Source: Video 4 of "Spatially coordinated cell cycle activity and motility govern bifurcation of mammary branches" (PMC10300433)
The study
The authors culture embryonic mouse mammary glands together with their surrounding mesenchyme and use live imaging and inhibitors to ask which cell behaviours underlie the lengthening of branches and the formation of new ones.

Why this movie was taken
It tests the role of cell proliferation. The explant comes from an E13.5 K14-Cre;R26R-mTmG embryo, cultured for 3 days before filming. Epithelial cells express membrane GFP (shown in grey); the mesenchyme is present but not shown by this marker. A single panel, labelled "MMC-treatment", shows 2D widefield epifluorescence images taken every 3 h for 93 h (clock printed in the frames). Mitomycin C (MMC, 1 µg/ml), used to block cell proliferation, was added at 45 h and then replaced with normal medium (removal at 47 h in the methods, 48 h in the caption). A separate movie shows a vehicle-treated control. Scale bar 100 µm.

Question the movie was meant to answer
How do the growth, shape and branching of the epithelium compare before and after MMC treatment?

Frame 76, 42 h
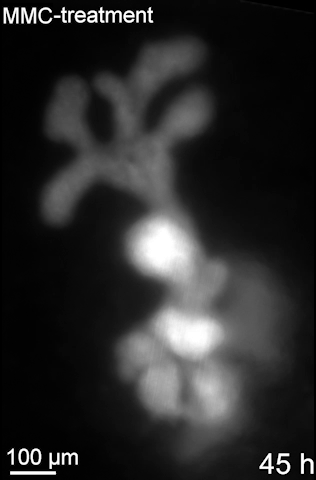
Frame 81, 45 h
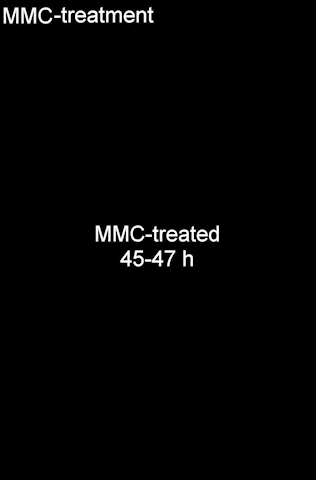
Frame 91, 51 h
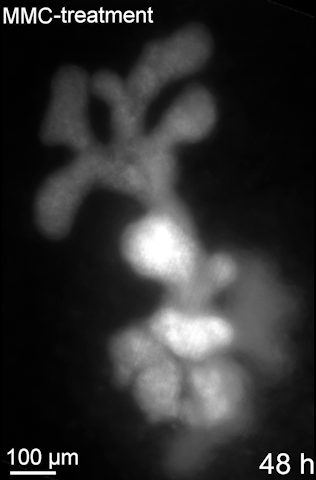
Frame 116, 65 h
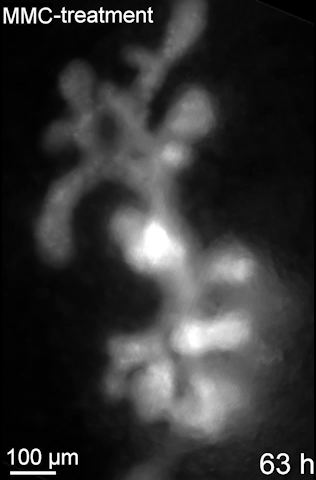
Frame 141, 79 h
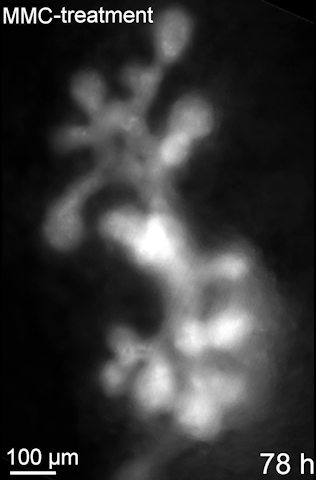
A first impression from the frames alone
Branch initiation appears to speed up just after MMC, while area growth stops. Seen: between the 48 and 57 h views, at least three buds become distinct on the slender arm, the central body puts out a side lobe, and a cleft divides the broad lobe's core, while the arm's outline levels off by 51 h. In the first 45 h this arm went from one end to five. Branch formation may therefore have become more frequent, not merely outlasted growth. Inference: blocked division may free cells for motility and rearrangement, or a mass that can no longer expand may be redistributed into smaller buds. A larger tree also offers more sites, and sharper focus after 48 h could reveal buds already forming; the flank corner was hinted at by 45 h.

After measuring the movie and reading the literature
Mammary buds outlast growth; no speed-up shown
After a drug stopped cell division, one mammary gland kept making a few buds for about 10 hours while its outline nearly stopped growing, but neither this gland nor the paper's counts from 12 treated glands show that budding sped up, and an untreated gland budded in the same hours too.

The tests this claim needs most, bud rate per duct length in many MMC and vehicle glands and a 3D check of earlier buds, cannot be run: one MMC explant is supplied. The paper's pooled event counts are the nearest substitute.

In that explant the raw events are mostly real. On the slender arm, two new buds (behind the farthest tip, and on the parent stalk) appear at 51-54 h in contour curvature and by eye. The third, a flank corner, was already convex at 39-45 h. In the lower lobe, the core's right bulge predates the drug. Arm area grew about a third from 36 to 45 h, 9-13% to 48 h, then 2-6% to 57 h, while the vehicle explant grew 18%. So budding outlasts area growth here.

A speed-up is not shown. The arm gained most ends between 15 and 36 h. Two or three events after the drug give 0.12-0.19 per mm per h: below 24-33 h (0.44), above the quiet 36-45 h (0.09, one event). The latter goes against my reading, but its interval runs from about 0.1 to over 80. The vehicle movie also makes about five buds or clefts at 48-60 h. Sharper images after 48 h favour seeing buds.

Fig. S3B covers 12 MMC glands: 12 events at 45 h, before the drug, then 5, 7, 3, 2, 1 and 2 to 63 h. Seventeen events at 48-57 h against 27 at 36-45 h give a ratio of 0.63 (0.32-1.2); extending to 63 h gives 0.49 (0.26-0.91). The answer depends on the baseline: without the 45 h peak, 48-51 h is 1.5 times 39-42 h (12 vs 8, 0.56-4.2). Vehicle gives 1.23 for the same windows, and no pair of windows shows a significant MMC-specific change. A brief, moderate rise is therefore not excluded, merely unsupported.

The first reader's mechanism has one foothold: cells near tips move faster within 8 h of MMC (Fig. 7H, four branches per condition). Tip advance overlaps control there, and buds were not measured. Whole-period counts show fewer branching events under MMC (Fig. 3H).

The source paper already marks two of these buds (Fig. 3E) and says most remaining branching falls within 16 h, limited by exhaustion of new cells. What is left is small: area nearly stops within 3-6 h, before budding ends, in this one explant. That late buds reuse existing tissue is inference; projected area is not volume.

Verdict: buds and near-plateau seen; acceleration unsupported; cause untested.

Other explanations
Primary rivals:
1. MMC truly but briefly raises initiation, since freed cells move faster. About 8%. For: Fig. 7H, faster tracks near the tip within 8 h (539 control, 395 MMC tracks, 4 branches each; opened); 48-51 h ratio 1.5 vs 39-42 h. Against: that interval includes 1; vehicle gives 1.23 for the same windows; Fig. 7G shows overlapping tip advance; Fig. 3C and 3H show fewer tips and events. Fig. 7 does not measure buds.
2. Mostly a visibility effect of sharper focus. About 10%. For: contrast jump at 48 h, and a sharpened look in the vehicle movie too. Against: the two stalk buds grow over several time points.

Contributors compatible with the best explanation:
3. A larger tree offers more sites: likely (about 60%), untested beyond this arm. Vehicle by eye gives about 0.12-0.15 events per mm per h at 48-60 h (4-5 events, about 2.8 mm), like the 0.12 of the MMC arm.
4. A mass that cannot expand is redistributed into smaller buds: about 20%. For: skeleton 566 to 670 px at flat area, 48-57 h. Against: projected area is not volume.

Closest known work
Nearest, PMC10300433 (source, opened): same explant and drug, branching continues but is reduced. It already contains the continued budding; only the timing of the area plateau and a length-normalised rate are left, and the latter is uninformative here.
PMC10959526 (opened for passages): embryonic mammary gland; proliferation and onset of branching are described as separable. It concerns first outgrowth, with no mitomycin passage found. Its reference list gives Nakanishi 1987, whose title says proliferation is not required for early cleft formation in salivary epithelium; that paper I did not open.
PMC10112963 (not opened; abstract): slower cells at mammary organoid clefts; no division block in the listing.
PMC3836695 (not opened; abstract): salivary cleft model.
Five searches listed no report of faster bud initiation after a division block.

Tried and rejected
Automatic endpoints as late bud counts: haze and looped daughters give spurious ends, 5 to 24 after 54 h. Far-stalk curvature fails after 57 h as the stalk leaves the fixed window. Lobes could not be segmented from haze, so were judged by eye. Single-arm rate tests are powerless. Twenty-four window pairs were compared; the significant MMC falls (p=0.017, 0.018) both use the 48-63 h window against baselines that include the 45 h peak, so they are not corrected for multiple windows. A statement in my first draft that the vehicle and MMC short windows show a real fall by 57 h is not made.

